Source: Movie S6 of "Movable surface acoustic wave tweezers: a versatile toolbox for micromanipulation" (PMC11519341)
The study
The authors build a device in which electrodes on a lithium niobate chip generate surface acoustic waves. The waves pass through a thin liquid coupling layer into a separate, closed microchannel. The chip sits on a motorised XY table, so the sound field can be moved relative to the channel. They test it on particles, bubbles, droplets, cells and small organisms.

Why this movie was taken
It is the test on a large living sample, a zebrafish egg (over 1000 µm across; used within days after fertilization). The egg is unstained; there is no fluorescent marker. The upper panel is the microscope view, labelled "Acoustic Field OFF" or "Acoustic Field ON". The drawings below are the authors' schematics of the embryo in the egg ("Front View"), not recorded data. Elsewhere in the paper, regular stripes show the standing wave pattern as ripples on an oil film; whether the stripes here are the same is not stated. Frame interval, input power and scale are not given for this movie.

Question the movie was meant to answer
How does the egg behave with the acoustic field off and on, and does its position or orientation change?

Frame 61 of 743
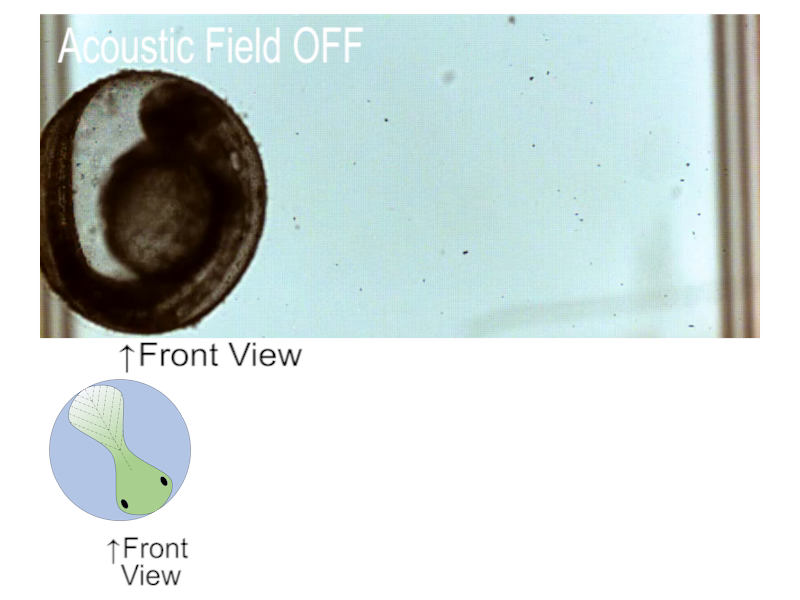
A zebrafish embryo sits curled inside its chorion, the acellular egg envelope, with perivitelline fluid filling the gap between them. The embryo feeds on its yolk, the large round mass at the centre. A dense lobe above the yolk is probably the head, and the trunk and tail curve around the yolk and along the inside of the chorion. That long tail suggests roughly a day of development, though without a scale or clock this is only an estimate. The unstained tissue and yolk look dark because they scatter and absorb transmitted light, whereas the fluid pocket stays clear.

The chorion shields the embryo mechanically but lets it turn inside. From about 17 hours, zebrafish embryos are known to coil spontaneously, so a change in posture need not be caused by sound. The experiment will ask whether acoustic radiation force, or streaming of the surrounding fluid, can shift or rotate this large egg. Whole-egg movement should carry chorion and embryo together; self-driven turning could move the embryo within a still chorion.

With the field off, the intact egg overlaps one of two striped structures that border the clear fluid. Because the stripes are visible without sound, they are not a sound-made ripple pattern; they are probably the electrodes of the wave source. This is the baseline position and orientation; one frame cannot show whether the embryo is moving.

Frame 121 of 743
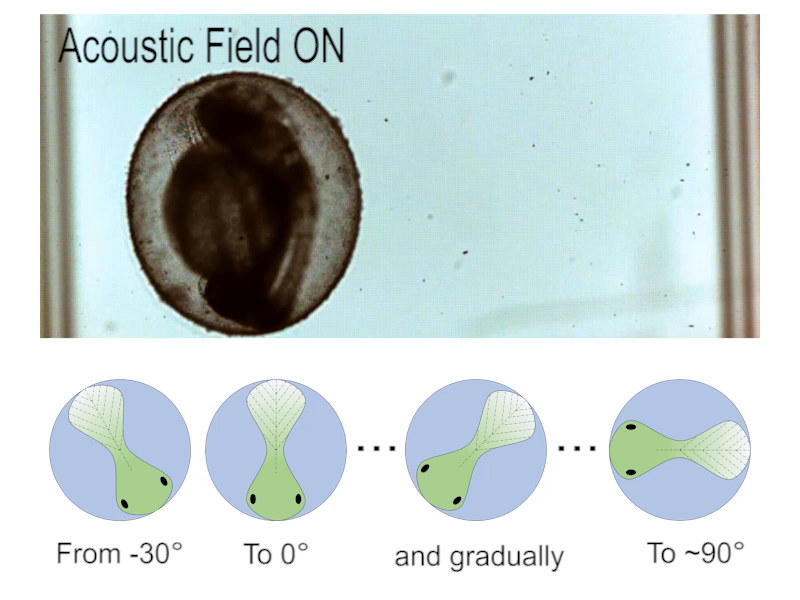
With the field on, the egg leaves the near striped structure, probably the electrodes, and the embryo turns with it, after staying still through the field-off frames. The egg is still at rest just after the label changes, then advances fairly steadily by about 0.4 of its diameter into the channel. The stripes stay put, so the egg itself is moving.

The embryo turns mainly about an axis running roughly from its head to the opposite side of the egg. Its tail swings inward across the yolk while the trunk draws away from the chorion's far side, so we now see the curl more nearly edge-on, with perivitelline fluid on both flanks. The slightly oval chorion also pivots within the view by at least 10°, and the head swings the same way, toward the electrodes. Head, yolk and tail turn as a unit, which fits passive rotation better than spontaneous coiling, which would bend the tail relative to the trunk.

Acoustic force or local streaming probably pushes the egg, perhaps making it roll along the channel floor. The scattered specks hardly move, but they may be stuck, so streaming remains possible. Chorion and embryo turn in the same sense, but whether they turn equally is unclear.

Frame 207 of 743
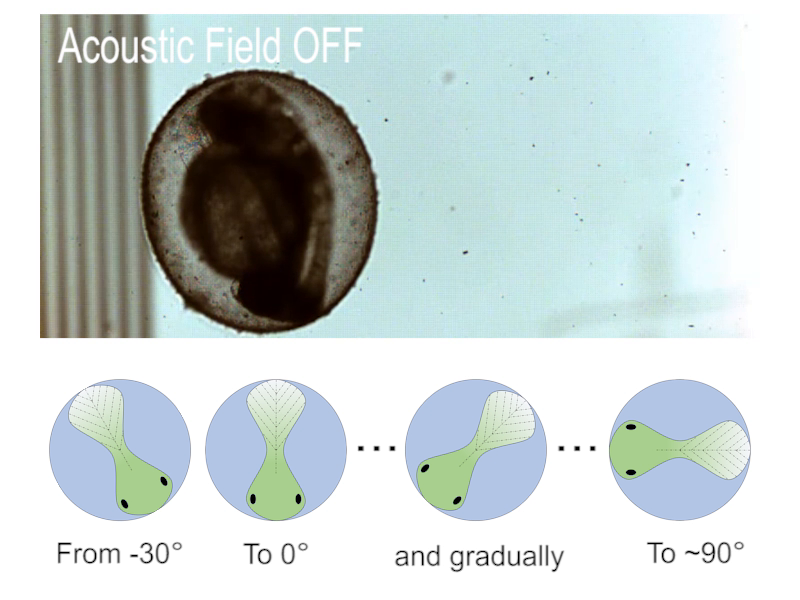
With the field on, the egg first travels farther from the near stripes and the embryo turns more edge-on. Once the field goes off, the egg drifts back by roughly a tenth of its diameter, then stops. The embryo's rotation partly reverses too, bringing the trunk back into view beside the yolk and the tail back over it. This coupling supports passive rolling. Gravity acting on the off-centre yolk and embryo, or fluid backflow, may cause the recoil. No tail bending suggests spontaneous coiling.

The egg and specks then stay put as both striped structures shift together, the near set approaching the egg and the far set leaving view. That joint movement shows that they are electrodes on the motorised chip. Moving the silent chip does not drag the egg, so its earlier motion needed active sound. The move probably places the source nearer the egg for the next push.

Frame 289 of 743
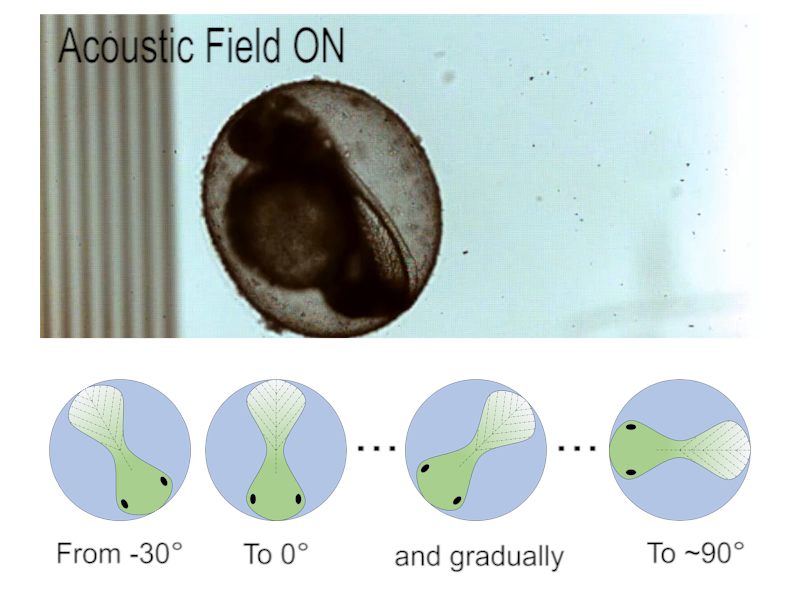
Switching the field back on pushes the egg away from the electrodes again and turns the embryo about more than one axis. While the field is off, the chip edges a little closer and the egg does not follow. The egg is still in place as the label changes, then advances about a quarter of its diameter, unevenly, with the electrodes stationary.

The embryo first rolls about its head-to-tail-bend line: the band crossing the yolk fades, and a thin translucent edge, probably the tail's median fin fold, comes into profile beyond the trunk. Later its long axis also tilts within the view by roughly 20°, the head swinging toward the electrodes and the tail bend away.

Pure rolling over this distance would turn the egg about 30° but would not produce that tilt, so an off-centre push or streaming probably adds torque. A bump on the chorion shifts in the same sense, suggesting that the envelope turns too. Head and yolk reorient together, making coiling alone unlikely, though a brief tail movement could contribute.

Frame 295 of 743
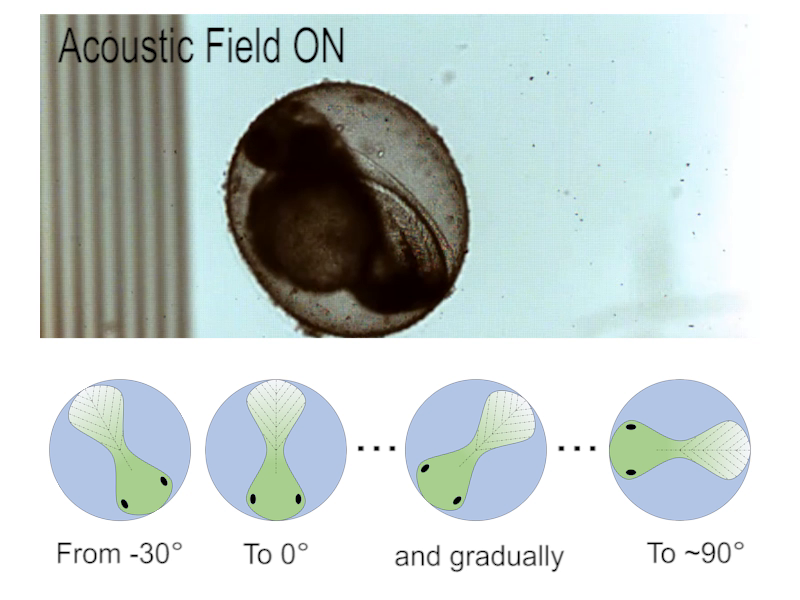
The egg keeps moving away from the electrodes while the embryo rolls about its head-to-tail-bend axis, bringing the broad side of the tail into view. The tail band widens beside the yolk, showing chevron-shaped myotomes (segmental muscle blocks), with the translucent fin fold along its outer edge. The egg tilts only about another 6° within the view, so rolling now dominates.

The egg advances about a tenth of its diameter. It is already moving before the chip starts to follow with the field still on, and its lead over the electrodes grows slightly. The sound field therefore pushes the egg while the source chases it, probably sustaining the force.

A small refractile spot over the perivitelline fluid moves forward faster than the egg's outline. If it lies on the upper chorion, this supports rolling of the whole egg, which without slip would turn it only about 12°. Tail curvature looks largely preserved, so active coiling is not needed, although a slight tail movement cannot be excluded.

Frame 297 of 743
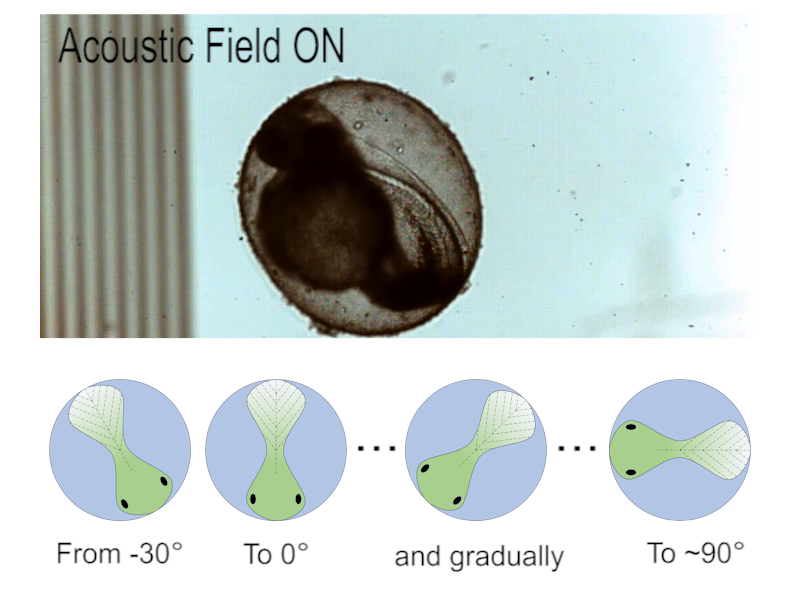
The egg takes another short step away from the electrodes and keeps rolling, carrying the embryo round with its curl unchanged. It advances about one-twentieth of its diameter, while the chip, still following with the field on, moves much less. Nearly all of this happens between one frame and the next; the apparent stillness afterward may be a repeated frame, so it is not evidence that the push stopped.

The translucent fin fold separates further from the tail muscle and can be followed closer to the head, which fits continued rolling about the head-to-tail-bend axis with little added tilt. Two small refractile spots over the perivitelline fluid move together, slightly faster than the chorion outline. If they lie on the upper envelope, chorion and embryo are turning in the same sense, perhaps with some slip against the floor, since rolling without slip would give only about 6°.

The paired dark, rounded masses at the head are probably pigmented eyes, suggesting an embryo somewhat older than one day. No separate tail bend indicates coiling.

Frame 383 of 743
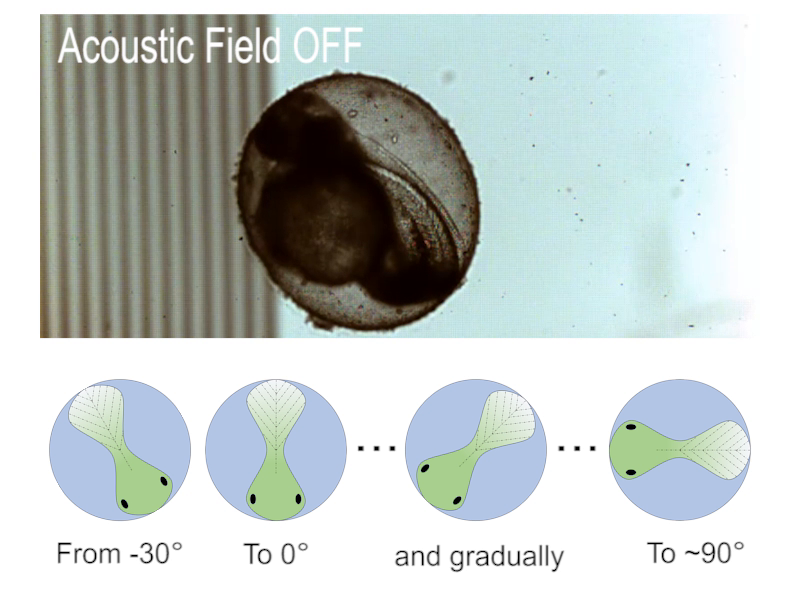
The egg's last advance is undone once the field goes off: it rolls back and the embryo turns back with it. It first gains about another tenth of its diameter, opening a clear window between yolk and tail and showing the fin fold broadly. With the sound off it gives back that distance, quickly at first and then as a slow creep. The window closes until the embryo nearly matches its previous pose.

The refractile spots travel nearly twice as far as the chorion outline in both directions, as expected for marks near the top of a rolling sphere. This strengthens the case for whole-egg rolling, by about 10°, and weakens my earlier suggestion of slip.

The returning egg moves against the advancing chip, whose electrodes now reach beneath it in view, so the chip is not dragging it. Gravity on the off-centre yolk and embryo probably supplies the restoring torque; backflow seems less likely because nearby specks stay still, though they may be stuck. The preserved curl gives no sign of coiling.

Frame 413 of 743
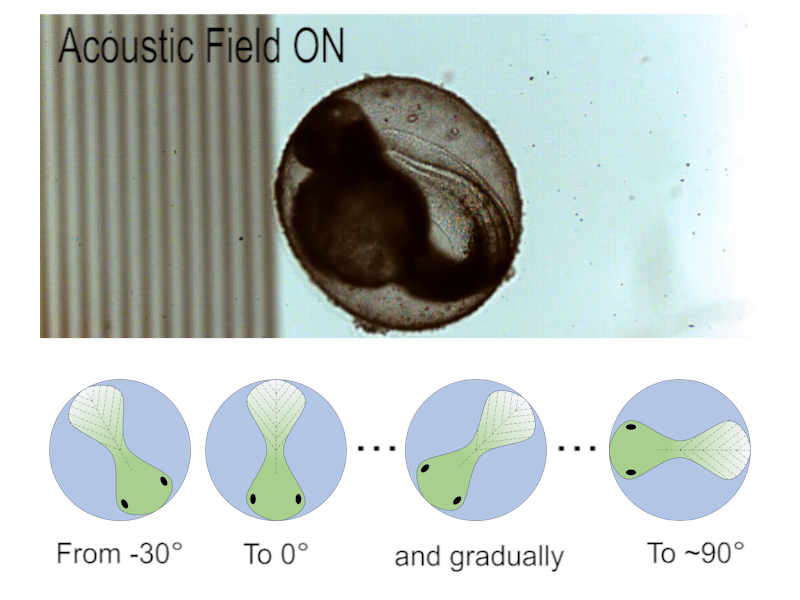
Restoring the field drives the egg away from the electrodes again and rolls the embryo back toward the pose it lost during the silent recoil. The egg rests until the label changes, starts slowly, then advances steadily by about one-sixth of its diameter, while the electrodes barely move. Active sound, rather than the chip's travel, therefore supplies the push.

The window between yolk and tail reopens, and the fin fold spreads into view along the tail. Because this change has now reversed and returned with the field, passive turning explains it better than spontaneous coiling; the tail's curl is preserved.

The refractile spots travel about one and a half times as far as the chorion outline, while the yolk lags slightly, as expected if the upper egg leads and the heavy yolk sits lower. Rolling without slip would give nearly 20°; the spots suggest somewhat less, so I would reopen the possibility of partial slip. They also swing slightly around each other, suggesting a small added tilt of the chorion.

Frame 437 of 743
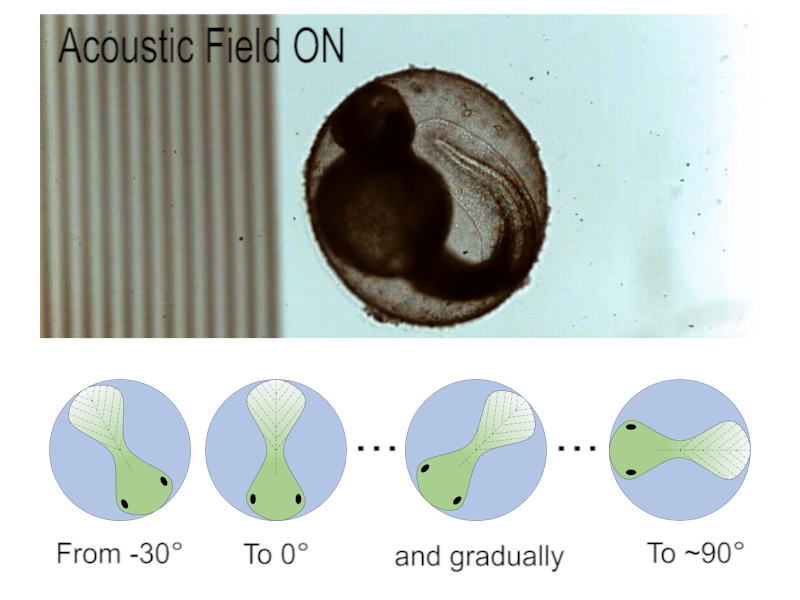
With the field still on, the egg keeps rolling away from the electrodes and now also pivots within the view. It advances steadily by about one-eighth of its diameter, with the electrodes shifting only slightly, so sustained sound remains the likeliest drive. The refractile spots again outrun the chorion outline and the window between yolk and tail widens, as expected for rolling.

Meanwhile the head swings forward and the tail bend lags, tilting the embryo's long axis by roughly 8°, opposite to the tilt in the second push. Bumps on the chorion's rim turn by a similar amount in the same direction. This is the clearest sign so far that envelope and embryo turn together, which argues against the embryo turning itself inside. An off-centre push or uneven floor friction probably supplies the torque.

The fin fold's rounded end is now clear beside the head, so the tail, folded back from the bend, reaches almost to the head. Its curl is unchanged.

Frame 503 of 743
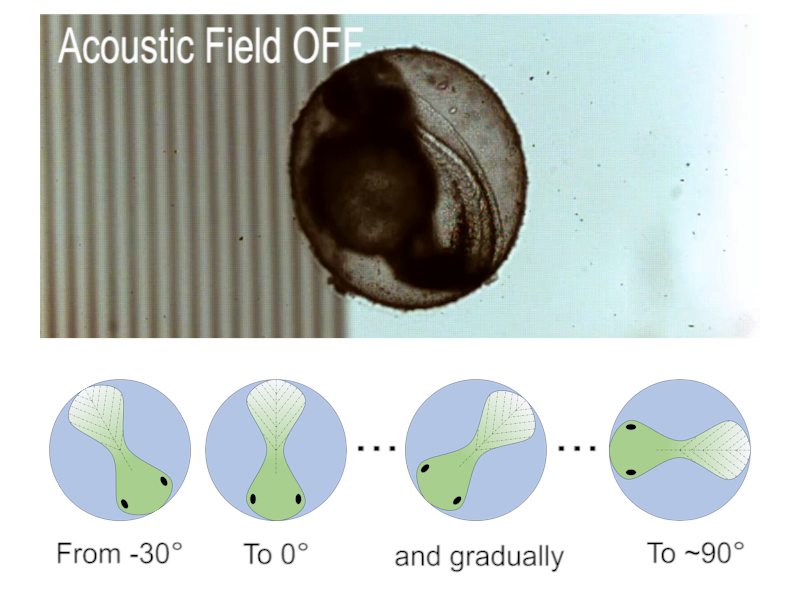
The egg reaches the limit of this push, slips back under continuing sound, responds briefly to an approaching source, then rolls back quickly at switch-off. It first gains about another twelfth of its diameter away from the electrodes and drifts slightly along them, opening the window between yolk and tail. It then retreats slowly while the label still reads ON and the electrodes are still, so the push probably weakens and lets the off-centre weight roll the egg back.

The chip next advances by nearly a quarter of an egg diameter. The egg first moves forward again, by about one-twentieth of its diameter, and then loses that gain before the label changes. This renewed advance suggests that the field is still active and that bringing the source closer briefly restores the push. Around the change to OFF the retreat becomes several times faster, which argues against a long label delay. The egg ends about one-sixth of a diameter behind its farthest point. The window narrows and the fin fold's end slips behind the head; the tail's curl shows no clear active bend.

The sideways drift and somewhat less than 10° of a forward pivot of the head survive the recoil; chorion and head–yolk axis turn together. Gravity would resist rolling but not turning about the vertical, so repeated pushes can probably ratchet the embryo's orientation.

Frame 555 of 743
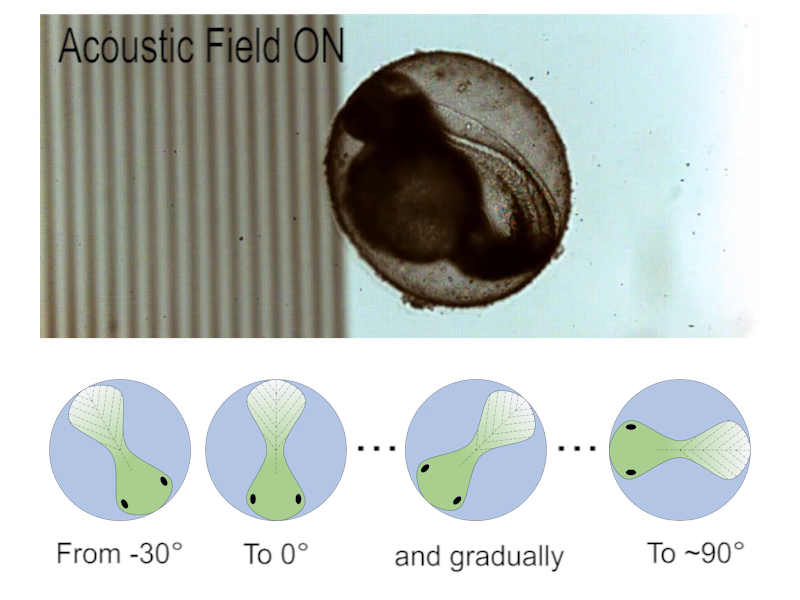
The egg finishes rolling back to a resting pose, and the restored field then pushes it away from the electrodes and pivots it strongly. With the field off, recoil slows over less than a tenth of a diameter and stops, closing the window between yolk and tail. That settling fits an off-centre yolk coming to rest under gravity against viscous drag. The egg is still at rest just after the label changes, then advances about a fifth of its diameter, speeding up, while the electrodes stay still.

The window reopens as the embryo rolls. Its head also swings toward the electrodes and its tail bend away, by roughly 15°, and chorion bumps turn equally, so envelope and embryo pivot together without visible coiling. The refractile spots no longer outrun the outline, probably because this pivot carries that side of the chorion backward.

The pivot matches the second push but opposes the tilt I described midway through the later one, so the torque's direction probably depends on where sound or streaming meets the egg. That weakens a simple one-way ratchet.

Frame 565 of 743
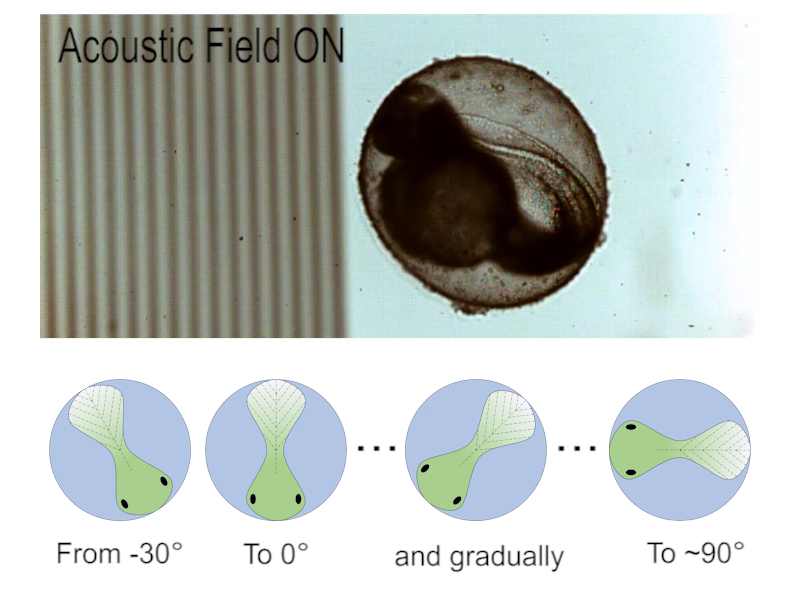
The sound keeps pushing and pivoting the egg, even after the egg has cleared the electrodes. The egg advances about one-seventh of its diameter at a fairly steady average pace while the electrodes stay still. Surface waves are known to travel beyond their electrodes and leak into fluid above, so force or streaming can still reach the egg there.

The embryo's head swings another 6–8° toward the electrodes and the tail bend swings away. Bumps at two places on the chorion turn by a similar amount, so the envelope and embryo still pivot together. The window between yolk and tail opens slightly, pointing to modest continued rolling. The refractile spot roughly keeps pace with the outline: the pivot should carry it backward, so rolling is probably carrying it forward, by perhaps 10°. Rolling without slip would give about 16°, so partial slip remains possible.

The tail's curl is preserved, with no sign of coiling. The sustained pivot suggests that the push stays off-centre, though uneven floor friction could contribute.

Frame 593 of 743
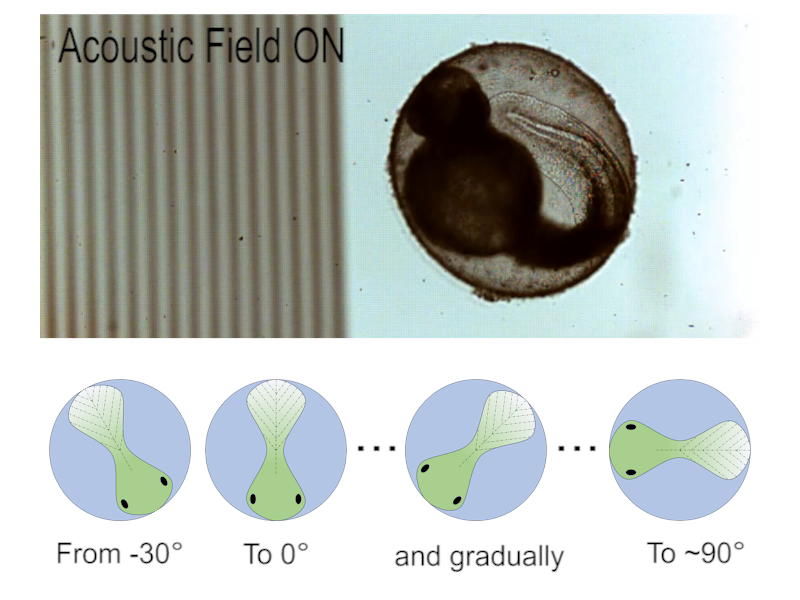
The sound-driven egg is nearing the end of this push: it slows, still rolling, and its pivot now reverses. The egg advances about one-eighth of its diameter, mostly early, then drifts about half that distance along the electrodes toward its head side, although the electrodes stay still. The slowing probably reflects a weaker push farther from the source, a growing restoring torque from the off-centre yolk, or both.

The window between yolk and tail opens wide, and the tail tip emerges beside the head, framed by its rounded fin fold. The refractile spot travels nearly twice as far as the chorion outline. After allowing for the pivot, that implies a roll near 13°, close to the 14° expected without slip, so slip is not needed here.

The head now swings back, away from the electrodes, by roughly 5–8°, and the chorion bumps turn similarly. This weakens my suggestion of a sustained one-way torque; uneven floor contact or shifting streaming could reverse it. The tail keeps its curl, so passive turning still suffices.

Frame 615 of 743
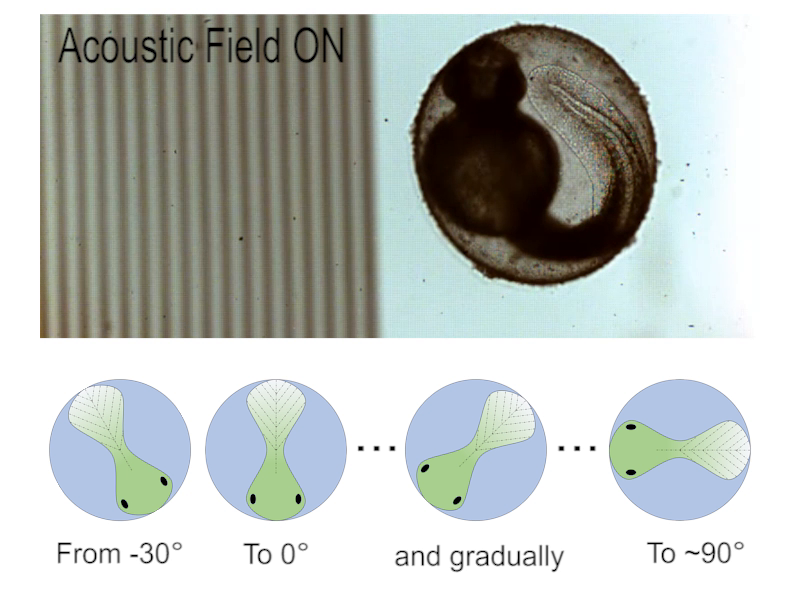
Bringing the sound source closer restarts the egg's advance, and the egg keeps pivoting the way it had just begun. The chip first holds still and the egg barely advances. The chip then moves forward by about an eighth of an egg diameter, and the egg moves with it by about a tenth, so the gap narrows slightly. This favours a push that weakens with distance, though the off-centre yolk may also resist further rolling.

The embryo's head swings about another 12° away from the electrodes, and the large chorion bump turns equally, so envelope and embryo still pivot together. Most of the opposite pivot from earlier in this push is now undone. The egg also continues drifting toward its head side even as its forward motion slows, suggesting sideways streaming or an off-centre force.

The head now looks more symmetrical, with dark lobes, probably the eyes, on both sides, which fits modest added rolling. The tail and its fin fold turn with the yolk, their curl largely preserved, so nothing here requires spontaneous coiling.

